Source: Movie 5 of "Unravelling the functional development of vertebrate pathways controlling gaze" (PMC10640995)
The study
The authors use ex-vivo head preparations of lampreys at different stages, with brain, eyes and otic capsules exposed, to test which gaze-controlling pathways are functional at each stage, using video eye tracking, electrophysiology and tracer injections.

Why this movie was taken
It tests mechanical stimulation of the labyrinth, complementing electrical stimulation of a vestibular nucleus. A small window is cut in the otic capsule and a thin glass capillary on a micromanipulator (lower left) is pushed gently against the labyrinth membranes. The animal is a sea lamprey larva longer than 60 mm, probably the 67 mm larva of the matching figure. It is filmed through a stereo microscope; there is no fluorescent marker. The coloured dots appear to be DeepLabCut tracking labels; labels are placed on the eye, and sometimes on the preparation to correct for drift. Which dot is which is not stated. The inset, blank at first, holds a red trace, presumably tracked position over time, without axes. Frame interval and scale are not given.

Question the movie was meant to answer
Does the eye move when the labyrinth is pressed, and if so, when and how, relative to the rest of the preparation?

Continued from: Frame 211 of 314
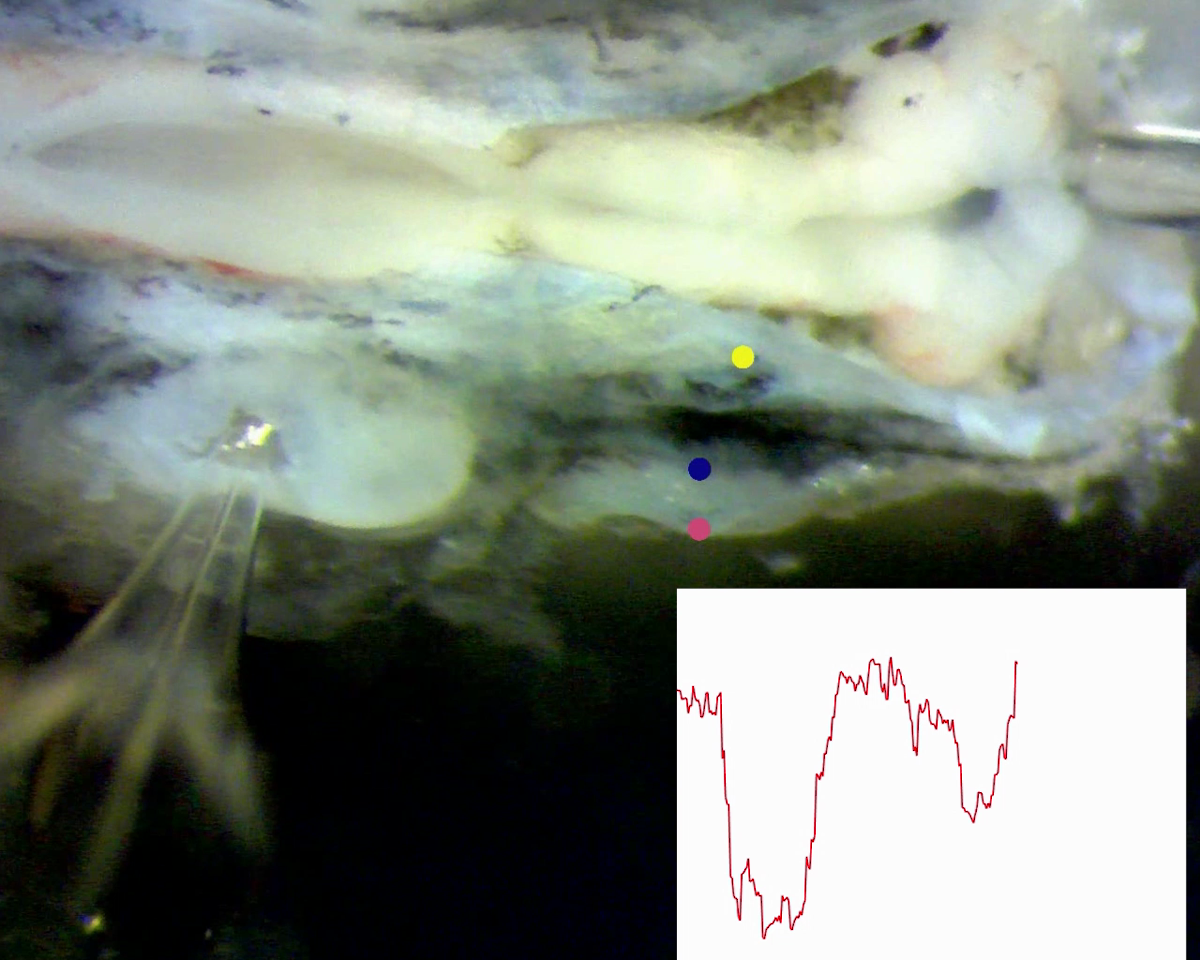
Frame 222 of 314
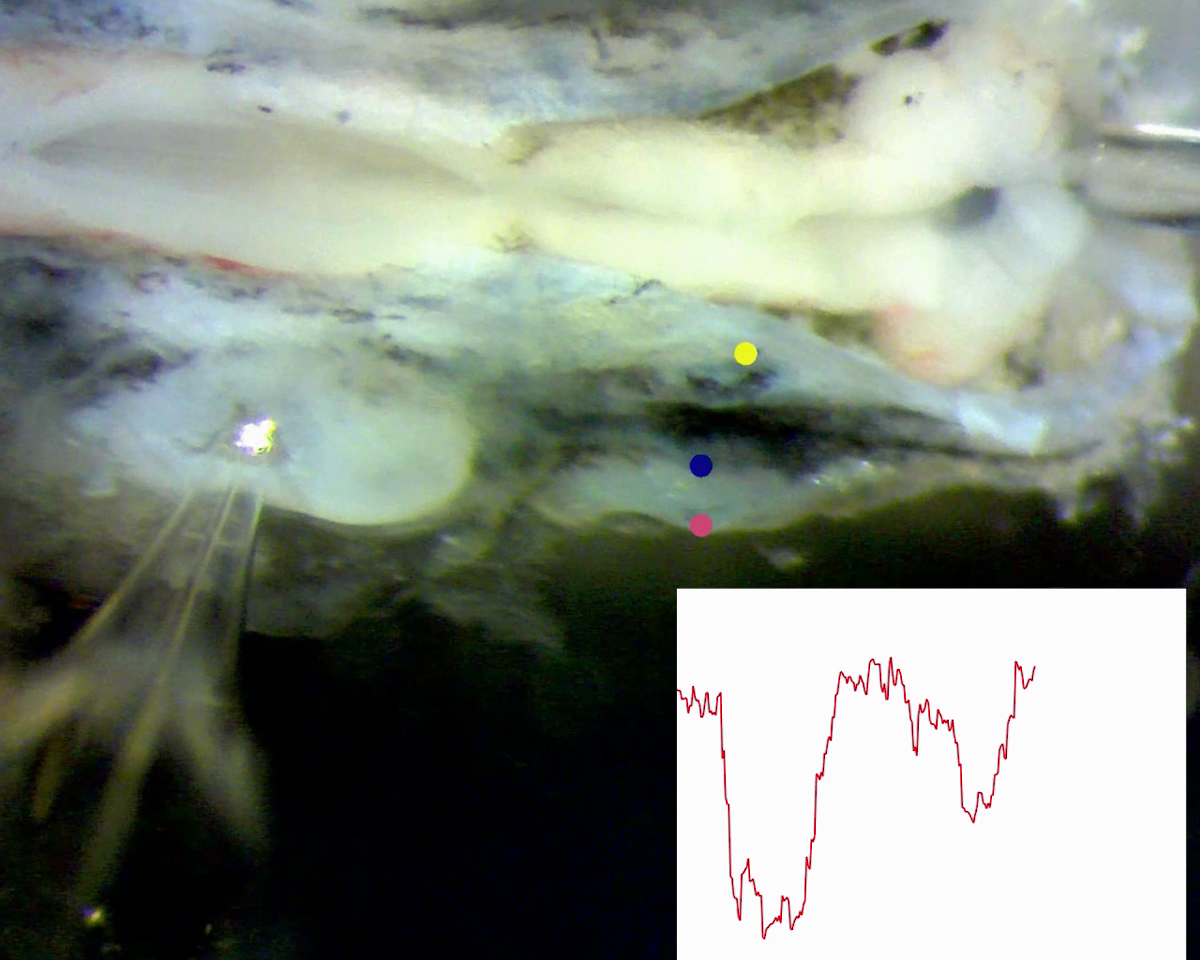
The eye is at rest, so the vestibulo-ocular pathway shows no visible motor output after the second displacement. The trace dips briefly from its jump, wavers within the range of the plateau that followed the first one, and stays above the original baseline. The eye, the tissue nearer the brain, the otic capsule and the brain all swing inward and very slightly forward together, with the tissue moving only a little more than the eye. Extraocular muscles pulling on the eye would instead move it against all of them.

The bright reflection at the window spreads and stays broad, as it would if the membrane or fluid surface had settled with less pressure on it. The capillary shaft moves inward farther than the capsule, which also fits release, but the tip remains at the window. Hair cells may therefore still be lightly touched, with too little deflection, or too much adaptation, to drive a visible movement.

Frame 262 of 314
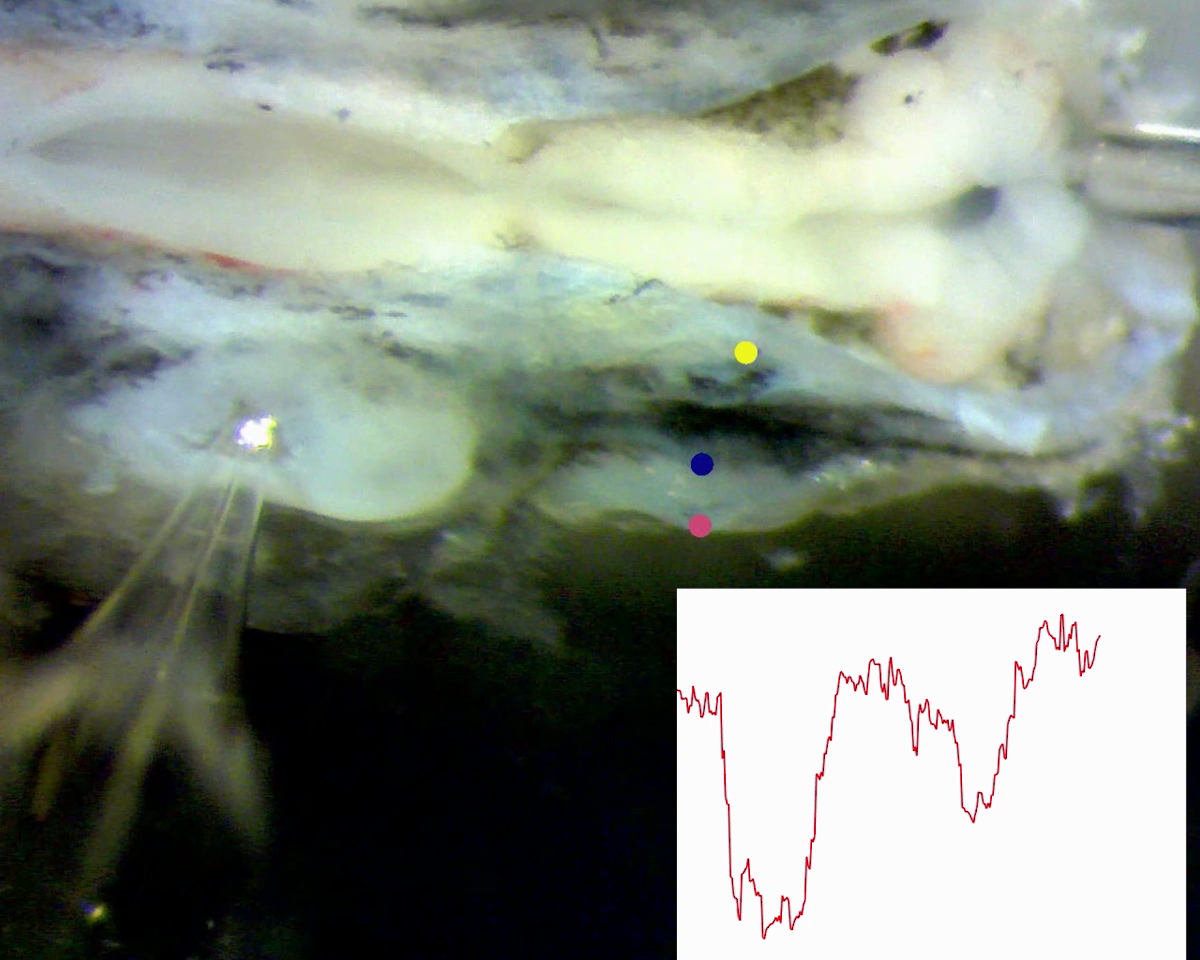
The vestibulo-ocular pathway shows no new visible motor output, and the eye stays at rest while the head finishes its inward swing. The trace climbs early to a new high, about a third of the first drop above baseline, then wavers, dips back to roughly the earlier plateau and turns up again.

The eye, brain, capsule and capillary shift slightly inward together until about frame 240 and then stop. Landmarks on the eye and on the tissue nearer the brain do not move farther apart, so the rise in the trace reflects mainly small movements of the labels, and there is no sign of extraocular muscle contraction.

The reflection at the window stays broad, giving no sign of a fresh push. Hair cells may be only lightly touched, or adapted to a steady contact. The wandering trace makes small deflections poor evidence for a reflex.

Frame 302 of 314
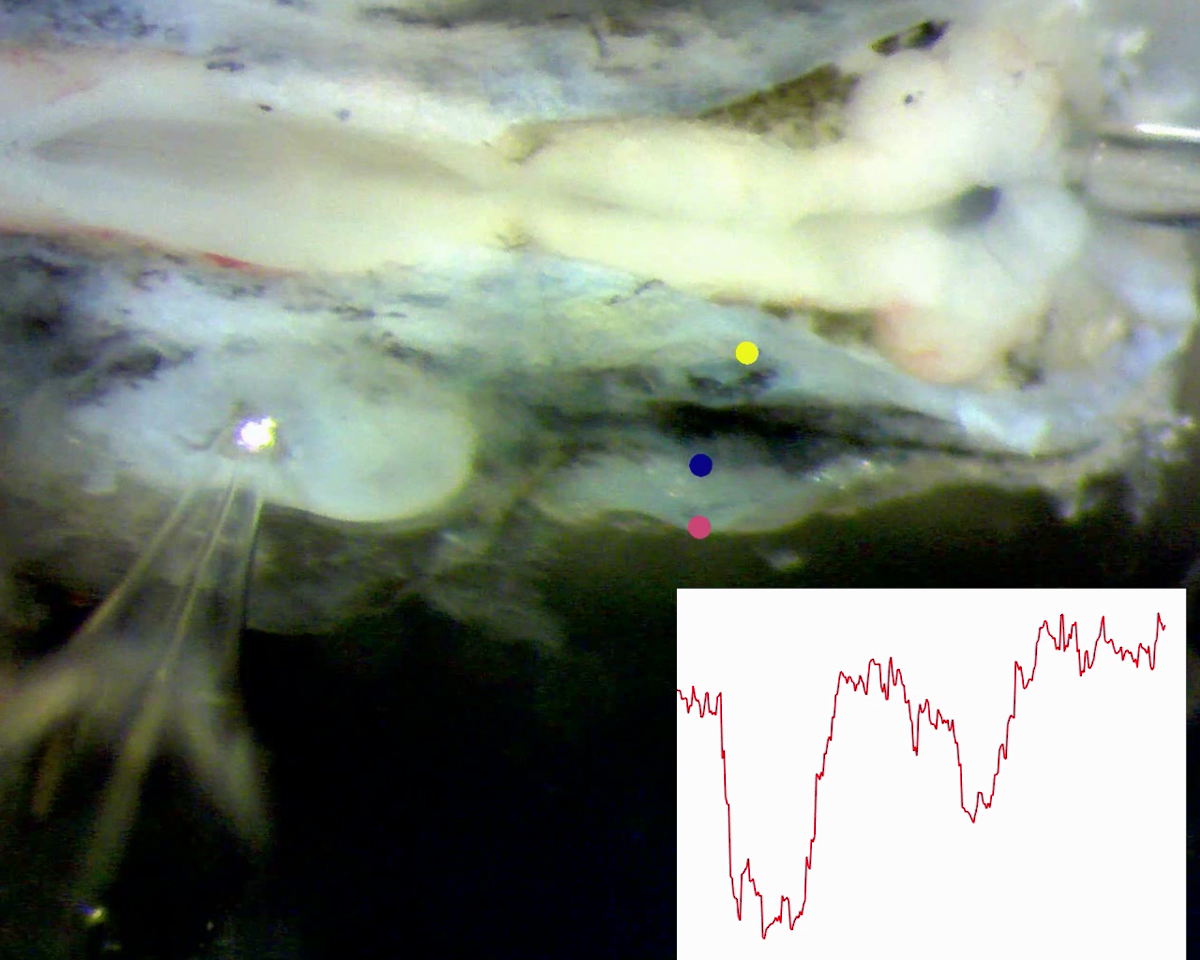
The vestibulo-ocular pathway stays without visible motor output, and the eye keeps its resting relation to the nearby tissue. The trace peaks briefly, eases to a level about a quarter of the first drop above the original baseline, then dips and jumps back to near its earlier high, while the eye, its outer edge and the nearby tissue barely move. The head has stopped swinging, as expected if the displaced tissue has settled into a new resting position.

The capsule and capillary are also nearly unchanged and the window reflection stays broad, so hair cells are probably receiving no new push; steady light contact remains possible. This quiet stretch gives a useful noise estimate: swings reach roughly a quarter of the first drop. The first displacement far exceeds that and the second is about twice as large, but the final sharp part of the aborted dip between them falls within it and could be tracking jitter. Size alone still cannot separate muscle contraction from passive pulling.

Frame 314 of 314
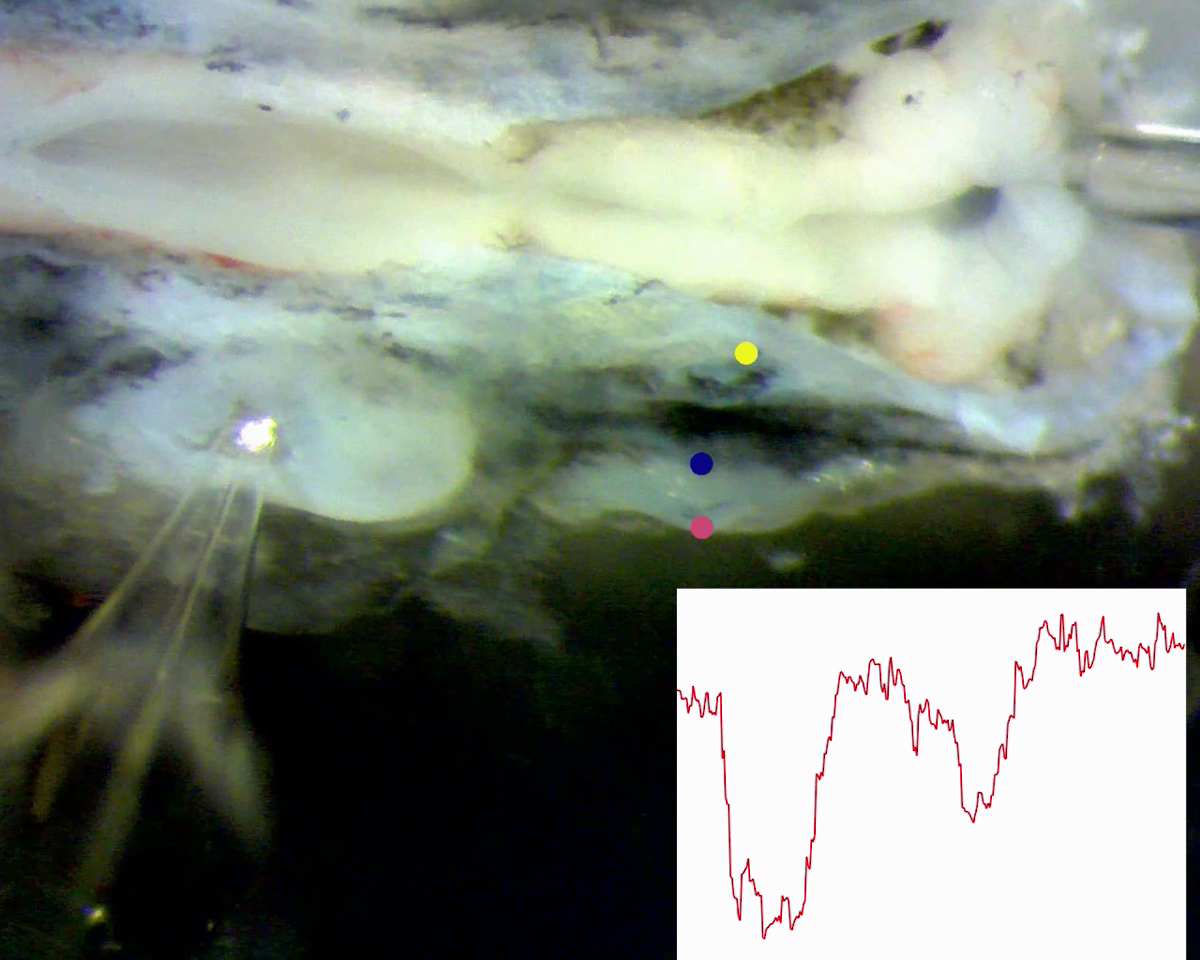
The vestibulo-ocular pathway ends the movie without further visible motor output. The eye, its outer edge and the nearby tissue move no more than tracking jitter. The trace eases from its late high to about a quarter of the first drop above the original baseline, within the noise already seen. The capsule, capillary and window are unchanged, so hair cells are probably getting no new push.

Across the movie, the eye's relation to nearby tissue changes twice: once strongly and held, then about half as far and briefly. Both times the capillary shifts and the window reflection shrinks at onset, and both reverse at the end, so pressing and release are the likely causes. Yet it is the capsule and the tissue that swing outward, while the eye surface stays near its place relative to the brain, and the backward and forward shifts are shared by all of them. The inward pull of the eye's outer margin at the first onset is the best remaining candidate for extraocular muscle action. A working labyrinth-to-muscle arc is therefore possible but not shown here; cutting the eighth nerve or recording from the muscles would separate it from passive pulling.

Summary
In this larval lamprey preparation, pressing the labyrinth should deflect hair cells, which drive hindbrain octavomotor neurons and, through them, the extraocular motoneurons. From the start the head swings slowly outward about its front end, eye included, without any change in spacing. At about frame 28 the capillary shaft shifts, the window reflection shrinks, and the capsule and the tissue beside the eye move outward more than the brain and the eye. The trace falls steeply from frame 29, stays low to about frame 80 and recovers by frames 98–108. A brief dip near frame 148 has no clear counterpart in the eye. A smaller excursion begins around frame 171, reaches about half the first depth near frame 184 and ends by frame 211. The eye then rests to frame 314, with the trace above its original baseline.

The trace follows the mean of the two eye labels minus the tissue label. The tissue label rides farther out than the pigment beside it during both excursions, so the trace shows roughly twice the change measured on the tissue itself. Relative to the brain, the eye surface hardly takes part in either excursion. Its backward shifts are shared by the capsule and nearby tissue and are not evidence for muscle contraction.

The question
Partly. The eye changes position relative to nearby tissue twice: a large, held excursion (frames 29 to about 98–108) and a smaller, brief one (about 171–211). Both coincide with signs of pressing, since the capillary shaft shifts outward and the window reflection shrinks at onset, and both signs reverse on release. The change is mostly the capsule and tissue moving outward while the eye stays near its place relative to the brain. That could be compensation that holds the eye, or passive lag. Only the eye's outer margin moves inward against its surroundings, at the first onset. The capsule moves at almost the same frame as the trace, so latency cannot be measured. The movie is compatible with a vestibulo-ocular response but does not exclude passive displacement.

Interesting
1. The first excursion is sustained and the second is about half as large. This could reflect tonic vestibular drive followed by adaptation or fatigue, or simply a lighter push. Confidence is low. Repeated, force-measured steps with eighth-nerve recording would separate these.

2. The capsule and brain move during both excursions, so the stimulus shifts the whole head as well as deforming the membranes. I am confident of the movement, but not that it excites hair cells. In another recording from this study (Video 3), the eye region moves and returns while brain and capsule stay still, which is a far cleaner sign of muscle action. Pushing the capsule without touching the labyrinth, before and after cutting the eighth nerve, would test this, with eye and rigid skull landmarks plotted separately.

3. The front of the eye's outer margin pulls inward at the first onset, peaks near frame 40, relaxes during the hold and pulls in again near frames 82–86. This might be a phasic-tonic muscle response, or a thin tissue edge rolling with the head. Confidence is low. Tracking more eye landmarks, with and without neuromuscular block, would test it.

